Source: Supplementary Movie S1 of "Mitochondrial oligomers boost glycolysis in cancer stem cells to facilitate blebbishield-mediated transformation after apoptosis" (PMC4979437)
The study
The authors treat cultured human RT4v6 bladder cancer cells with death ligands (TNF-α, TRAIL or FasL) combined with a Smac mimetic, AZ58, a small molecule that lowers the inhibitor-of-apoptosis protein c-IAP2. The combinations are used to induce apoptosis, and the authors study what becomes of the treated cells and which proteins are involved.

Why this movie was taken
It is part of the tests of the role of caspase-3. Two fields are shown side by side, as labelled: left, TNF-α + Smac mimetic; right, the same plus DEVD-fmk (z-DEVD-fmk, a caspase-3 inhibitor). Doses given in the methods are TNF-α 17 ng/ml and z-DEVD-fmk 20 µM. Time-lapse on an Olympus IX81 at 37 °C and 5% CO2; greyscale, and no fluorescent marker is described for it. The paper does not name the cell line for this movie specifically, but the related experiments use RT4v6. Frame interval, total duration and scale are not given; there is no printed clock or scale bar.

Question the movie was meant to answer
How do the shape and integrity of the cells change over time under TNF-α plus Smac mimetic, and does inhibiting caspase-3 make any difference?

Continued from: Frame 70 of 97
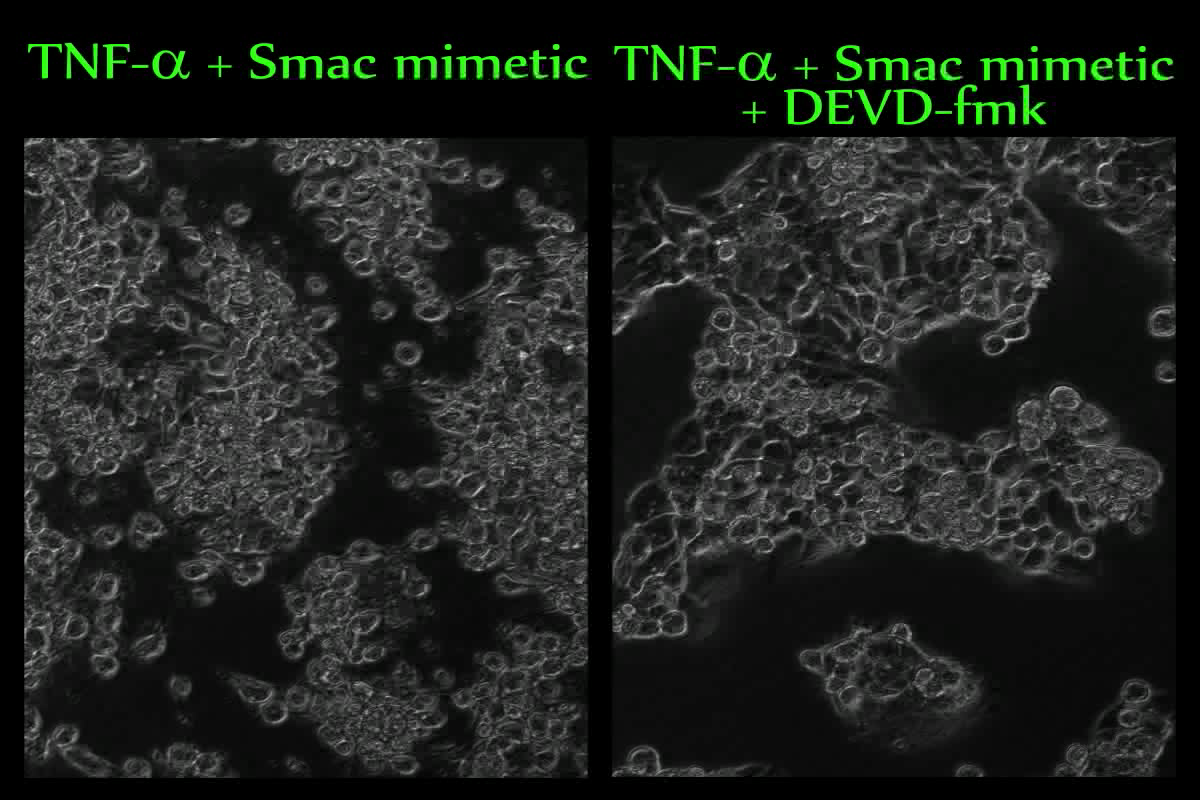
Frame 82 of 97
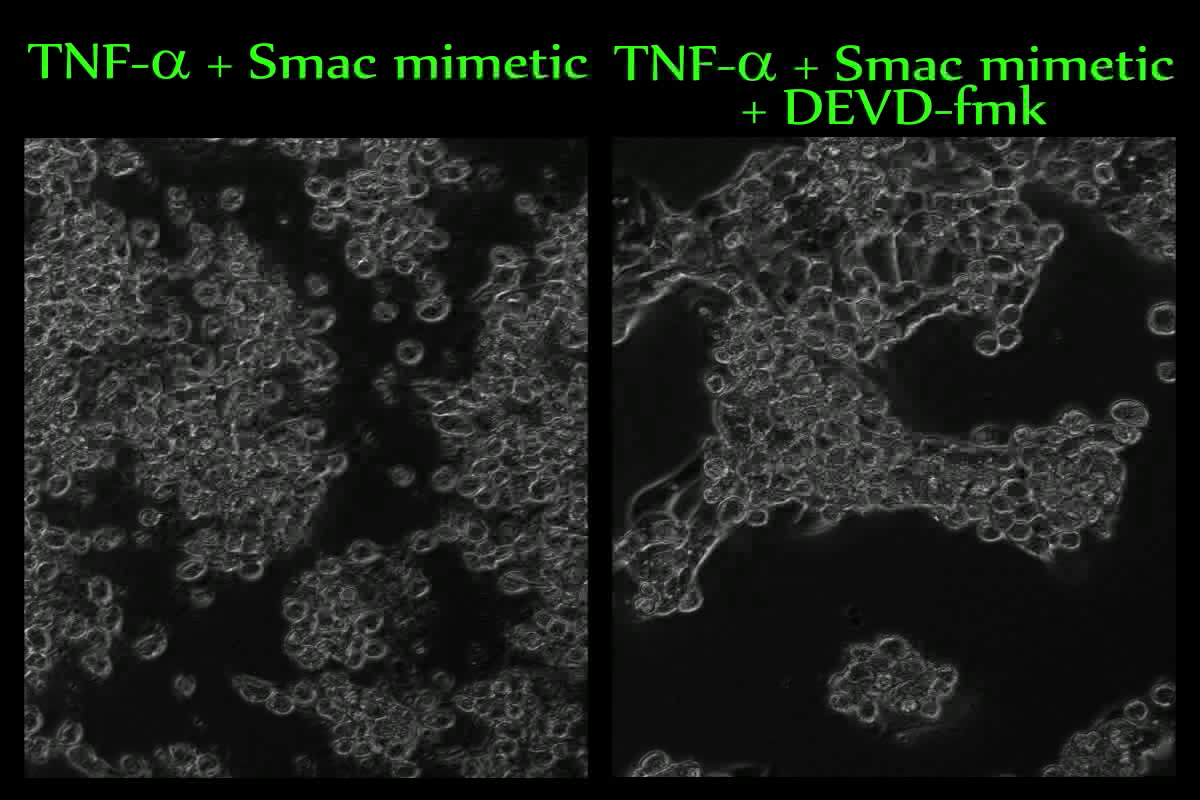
With DEVD-fmk, the epithelium is contracting as a mechanically coupled sheet. The central region and right arm crowd into a denser, narrower mass, while their free margins become smooth concave arcs pulled between a few remaining corners. Cells linking the lower-left lobe to the sheet are stretched into long strands, and the upper lobe's edge draws to a point, with elongated cells and open spaces behind it. The round island becomes a compact cluster with only a faint spread fringe left at one side. Actomyosin tension passing through surviving junctions, against failing substrate adhesion, probably explains this. Junction loss can depend on these proteases: in another bladder line, RT-112, z-DEVD-fmk blocked apoptotic cleavage of the junction protein tricellulin (PMC6801678). Sparing such contacts would let later contraction pull in whole islands instead of scattering cells. Continued contraction suggests some cells remain energetically competent, but does not prove they will survive.

Without inhibitor, change is slower: rounded, cell-sized bodies stand out more clearly, and the recent cleft largely fills in. No flat epithelium returns, so this is rearrangement or loose aggregation rather than clear recovery. The teardrop cell persists, now touching rounded neighbours.

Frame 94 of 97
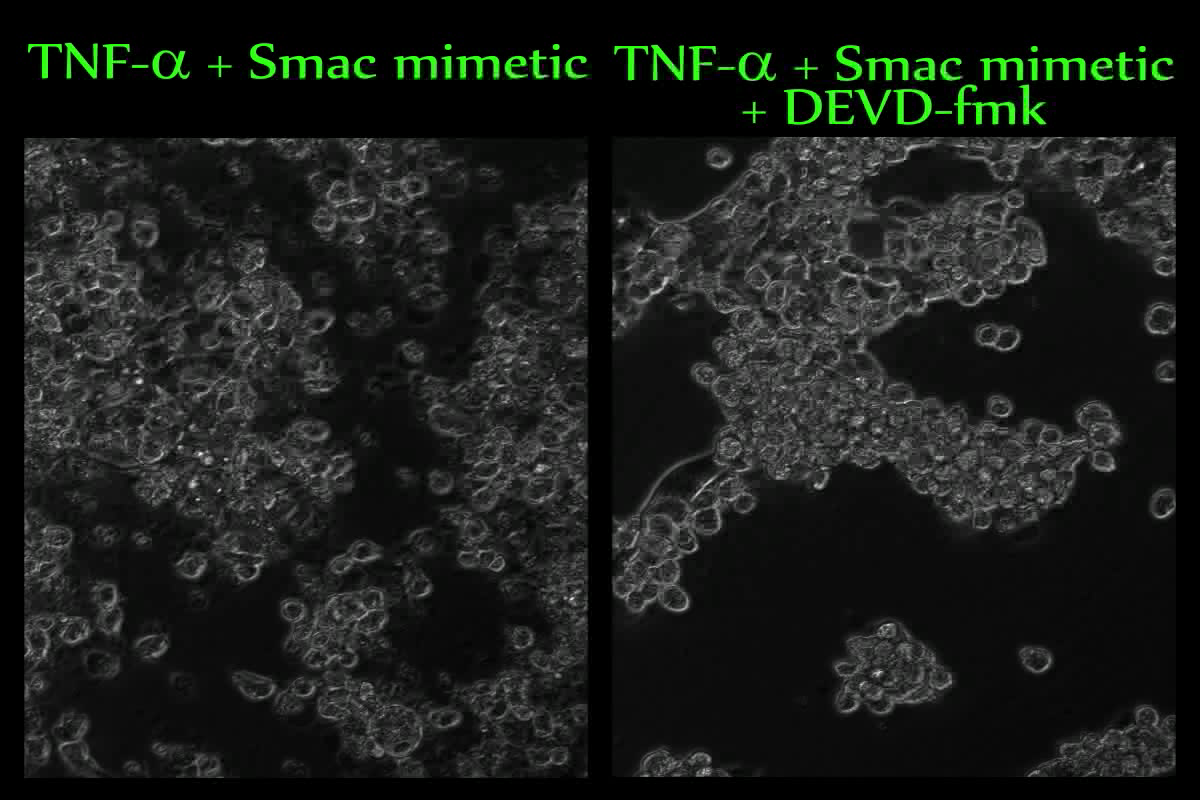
Without inhibitor, the rounded cells now enter a new, terminal phase that looks like secondary necrosis. Separate cells that had kept a bright, sharp rim for many frames lose it within about one to three frames, each at its own time and most from frame 91, leaving a pale, granular ghost; one beside the teardrop cell also puts out a faint swollen bubble. Neighbours stay sharp, so lost focus alone cannot explain this. Cytoplasm probably leaks or dilutes as membranes fail, as happens to unengulfed apoptotic cells in culture, where caspase-3 cleavage of the gasdermin DFNA5 can drive ballooning (PMC5216131). The large mass opens gaps as its cells pale. In the lower island a round profile about twice a neighbour's diameter forms but keeps its rim, favouring a packed or fused group over lysis. The teardrop cell persists.

With DEVD-fmk, free round cells keep their bright rims while tension begins to break the sheet. The upper lobe draws back, leaving two round cells from its tip as a free pair, and openings widen among its elongated cells. The right arm bunches and sheds one cell from its upper edge, and the corner island sheds another toward the compact island. The lower-left lobe resolves into globes still linked by strands. Probably the weakest junctions yield to residual actomyosin pull.

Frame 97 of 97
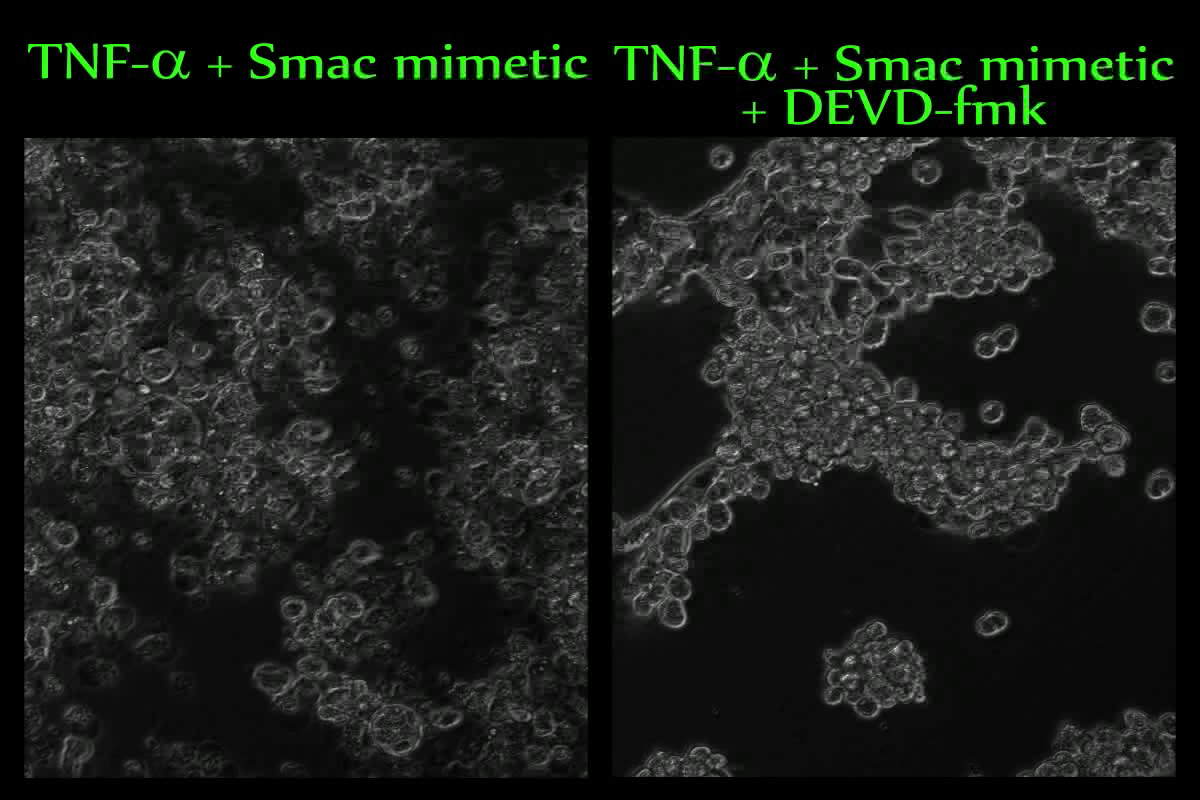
Without inhibitor, lysis-like change now reaches many of the remaining rounded cells. More of them lose their rims, and some carry a pale bubble bulging from one side, as expected when a failing membrane balloons. A few still have crisp outlines beside them, so the paling is a change in the cells more than in focus. The teardrop cell finally loses its taper and rounds into a broad, dimmer oval, ending its long resistance, though its death is unproven. Another large round profile appears in the large mass within about two frames, while the one in the lower island keeps its bright rim; swelling, aggregation or fusion are all possible.

With DEVD-fmk, cells keep their bright rims and the epithelium is still pulling on itself. The strand joining the lower-left lobe to the sheet straightens, the angular island gathers into a nearly round cluster, and the opening in the upper lobe narrows as new gaps appear beside it. Residual actomyosin tension through surviving junctions probably drives this. The single cell near the island moves closer and looks two-lobed.

Overall, DEVD-sensitive caspases appear to drive the early collapse and loss of cohesion, and perhaps the late lysis; inhibition delays contraction without restoring normal epithelium.

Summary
TNF-α plus loss of c-IAPs lets TNFR1 signalling, as known from other cells, pass through RIPK1, FADD and caspase-8 to caspase-3, which dismantles cytoskeleton, junctions and nucleus. Time is given in frames because no interval is stated. Both cultures began as flat, junctioned epithelium and stayed so through frame 13. Without inhibitor, blebbing began about frame 18 at scattered sites, had overtaken most of the large island by frame 24 and nearly all epithelium by frame 34, as expected of switch-like execution with cell-to-cell thresholds. The cells then separated into rounded, bright-rimmed bodies that loosened and partly regrouped (frames 46–82). From about frame 91 many of these lost their rims one by one and became pale, sometimes ballooned ghosts, which looks like secondary necrosis. With DEVD-fmk, the first focus blebbed almost as early, by frame 20, but only local foci had done so by frame 28. Rounding was widespread by frame 46, yet surviving contacts held cells together, and the sheet contracted into dense clusters, taut arcs and strands (frames 70–82), with a few shed cells by frames 94–97. Its cells kept bright rims to the end. Probably actomyosin tension outlasted substrate adhesion.

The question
Partly. TNF-α plus Smac mimetic turns flat epithelium into blebbing heaps, then separate round bodies, then pale ghosts. DEVD-fmk clearly makes a difference: at frame 28 most inhibited cells keep their mesh while most uninhibited islands have collapsed, at frames 46 and 82 they remain far more cohesive, and at frame 97 they lack the widespread lysis-like paling. It scarcely delays the first deaths but limits their spread. Protection of shape is incomplete, since by frame 97 the inhibited cells are rounded and clustered too; whether they would lyse later is not shown. The comparison is clear, but attributing it to caspase-3 alone is not: the inhibitor can hit caspase-7 and others, no activity is reported, and there is one field per condition. There is no viability dye and no untreated or inhibitor-only control.

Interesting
First, the late paling without inhibitor is asynchronous, with sharp neighbours beside pale cells, so it is not just lost focus. A companion movie of cells given TNF-α plus cycloheximide ends in similar pale bodies. In other cells caspase-3 cleaves the gasdermin DFNA5 to drive ballooning (PMC5216131), which could explain why DEVD-fmk spares cells here, but the inhibited culture may simply be running later. That cells change is well supported; membrane rupture is a guess. A membrane-impermeant dye, longer filming and DFNA5 knockdown would test it.

Second, round profiles about twice a neighbour's diameter form without inhibitor, in the lower island from frames 81–85 and in the large mass at frames 95–97. The first keeps its rim while neighbours pale, favouring a tight aggregate or fusion over lysis; their presence is fairly certain, their nature is not. Mixing cells with two labels, plus confocal stacks, would separate these. A teardrop cell that resisted until frames 96–97 is also unexplained, and single.

Third, with DEVD-fmk the epithelium pulls in as a coupled sheet (frames 70–97), suggesting that DEVD-sensitive cleavage normally uncouples cells while another pathway drives contraction. In bladder RT-112 cells z-DEVD-fmk blocks apoptotic cleavage of the junction protein tricellulin (PMC6801678). Coupling is well supported, the mechanism is a guess. ROCK or myosin inhibition, junction-protein blots, caspase-3/7 knockouts, and caspase-8 or RIPK1 inhibitors would test it.

